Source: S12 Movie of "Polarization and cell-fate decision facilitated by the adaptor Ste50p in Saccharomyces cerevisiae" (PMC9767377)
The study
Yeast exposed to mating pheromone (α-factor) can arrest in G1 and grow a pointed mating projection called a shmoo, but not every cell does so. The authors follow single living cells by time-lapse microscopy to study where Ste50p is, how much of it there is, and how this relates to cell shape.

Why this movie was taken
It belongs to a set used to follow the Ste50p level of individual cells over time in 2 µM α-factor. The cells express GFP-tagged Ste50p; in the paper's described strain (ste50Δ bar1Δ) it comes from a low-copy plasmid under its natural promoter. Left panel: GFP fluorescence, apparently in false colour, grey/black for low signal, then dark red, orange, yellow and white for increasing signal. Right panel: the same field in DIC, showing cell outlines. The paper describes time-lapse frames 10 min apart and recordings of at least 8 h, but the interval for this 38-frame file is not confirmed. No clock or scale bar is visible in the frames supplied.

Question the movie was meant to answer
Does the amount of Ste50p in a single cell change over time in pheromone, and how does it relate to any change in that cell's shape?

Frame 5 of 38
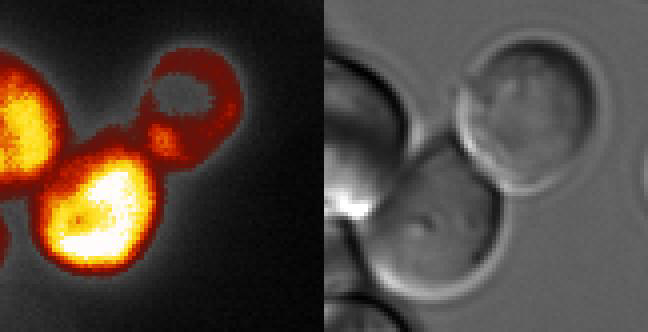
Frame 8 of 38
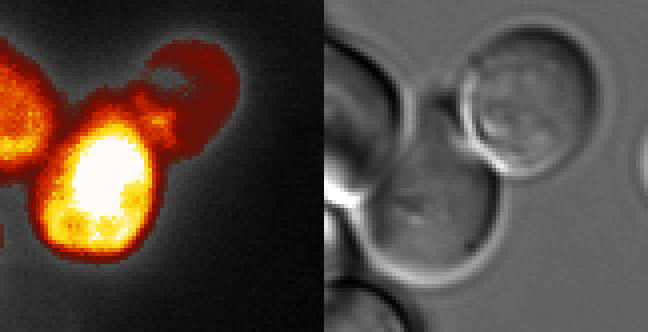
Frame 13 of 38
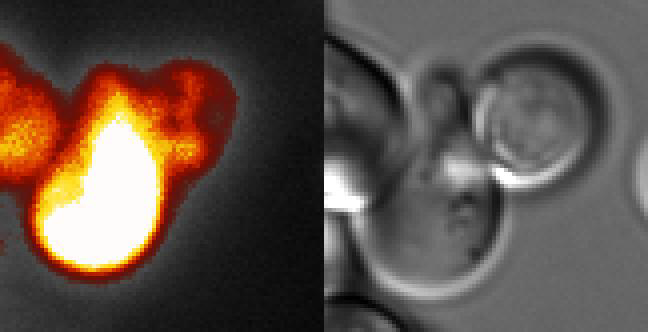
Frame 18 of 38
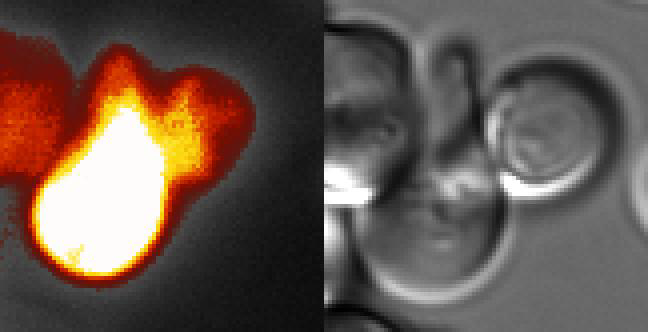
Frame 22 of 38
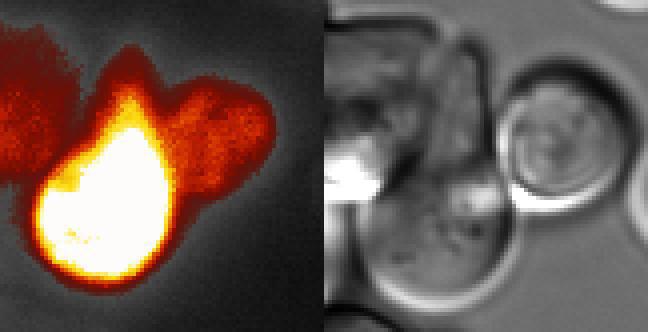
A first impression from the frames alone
Ste50p-GFP rises as one cell builds its projection, stays high through the stall, then falls while the shape remains. In the frames, the central cell develops an angular corner at frames 5-6. Its body goes from partly saturated to almost wholly saturated by frames 12-15, while a finger grows. Extension slows around frames 18-22, but the body stays saturated until about frame 29, and the saturated area then shrinks to a small remnant by frame 38. The projection does not retract. Inference: high Ste50p goes with active building and is not needed at the same level to hold the shape, as expected if the wall preserves it. The decline follows the stall by many frames, so falling Ste50p is unlikely to have stopped growth. Saturation hides the peak and any early decline.

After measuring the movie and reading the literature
Signalling protein surges while a yeast projection grows
A yeast cell exposed to mating pheromone fills with the signalling protein Ste50p while it grows a mating projection; the signal then fades from the projection as growth slows and later from the cell body, while the shape stays, and the paper already reports this course.

Yeast exposed to mating pheromone can stop dividing and grow a pointed projection. Here one cell does so while its GFP-tagged Ste50p is followed. The first reader said that Ste50p climbs during building, stays high through the stall, then falls while the shape remains.

First, what could not be tested: the images are clipped and false-coloured, from one optical sheet, with no volume marker or bleaching control. Timing can be read; protein amount and cause cannot.

The course is in the pixels. The saturated fraction of the body goes from 0.38 at frame 5 to 0.97 at frame 15, slips to about 0.8 by frame 20, is 0.73 at frame 29 and 0.10 at frame 38. The projection lengthens until about frame 16, slows and stops at about 21-22, then does not retract. Frames 3-4 are an acquisition fault.

The interpretation needs correction. The lag between growth arrest and decline belongs to the clipped body signal. Inside the projection the signal falls from frame 16 to 24, during the slowing, at all six sampling offsets. So the movie does not show that falling Ste50p is unlikely to have stopped growth, nor that it did. A smooth oval seen in DIC, perhaps a vacuole, could simply displace cytoplasm (inference).

Across movies, the rise with a growing projection and the retained shape appear in 4 of 4 shmooing cells (S7, S10, S11, S12). The projection dims before the body's main drop in 3 of 3 testable cells. The whole-body fall appears in 3 of 4: S7's cell keeps brightening, though neighbour glare confounds it. S13 cells without projections change little, but in S14 one cell without a visible projection rises, then fades while going out of focus. That weakens both specificity and the reading of late dimming as protein loss.

The source paper already contains the result. It cites S10-S12 for rising Ste50p, reports a 3.42-fold increase concurrent with extension and a single peak in 10 shmooing cells, and plots the later decline. It reports that Ste50p leaves the projection as length plateaus and is not required for shmoo retention. The picture of its S4 Fig could not be displayed; the legend agrees. Searches found no other study of Ste50p levels over time.

Verdict: a real observation, ordinary for this paper, with its causal inference only partly supported. Raw, z-summed GFP with a volume marker, aligned to growth arrest in many cells, would settle the order.

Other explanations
1) Focus drift or photobleaching contributes to the late fall: about 40% as a substantial contributor, 10-15% as the whole cause. For: left neighbour dims and background rises in S12; an S14 cell dims as it defocuses. Against: S7's cell brightens through 39 frames and S13's cells do not fade through 29; some of the paper's multi-shmoo cells keep rising.
2) Loss in the projection is displacement by a vacuole or tilt out of plane: about 40% as contributor. For: a smooth oval fills the S12 projection in DIC from about frames 20-24. Against: the same loss in S10's thin projection without an obvious oval.
3) The rise is more cell in the optical sheet, not more protein: about 10%. S13 shows little rise, but its display is stretched differently, so this is weak evidence against.
4) Dilution, shut-off of the response or degradation for the body fall: not separable here.

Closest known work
PMC9767377 (source, opened) is the nearest known paper: same protein and movie set, same rise, peak, fall, retraction from the projection and shape retention. What is left as new is only the explicit order 'projection first, body later', which its Figs 3 and 4C together imply. PMC5546706 (opened by keyword only): no match for Ste50, so no direct precedent. PMC5043577 (seen in search, not opened; wall elasticity of shmoos): bears on the wall holding the shape. Searches found no other paper following Ste50p levels.

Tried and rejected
Total GFP from the unsaturated halo below the body: abandoned, since the cell edge moves to the sampling line and background rises. Neighbours as controls: the left one appears to project too, the right one takes up the central cell's glare. Single-peak bottom-edge tracking was noisy and was replaced. DIC gradient lengths in S10 and S11 jumped erratically and were not used; length there is from a low fluorescence threshold, which depends somewhat on brightness. In S11 the distal value is low throughout (0.80 at frame 11, 0.60 at 27), so the neck was used. Whole-panel counts in S14 mix cells and a bright neighbour; the single-cell rise and fall there is by eye. The dim frames 3-4 of S12 were rejected as biology. No body-peak time is claimed.

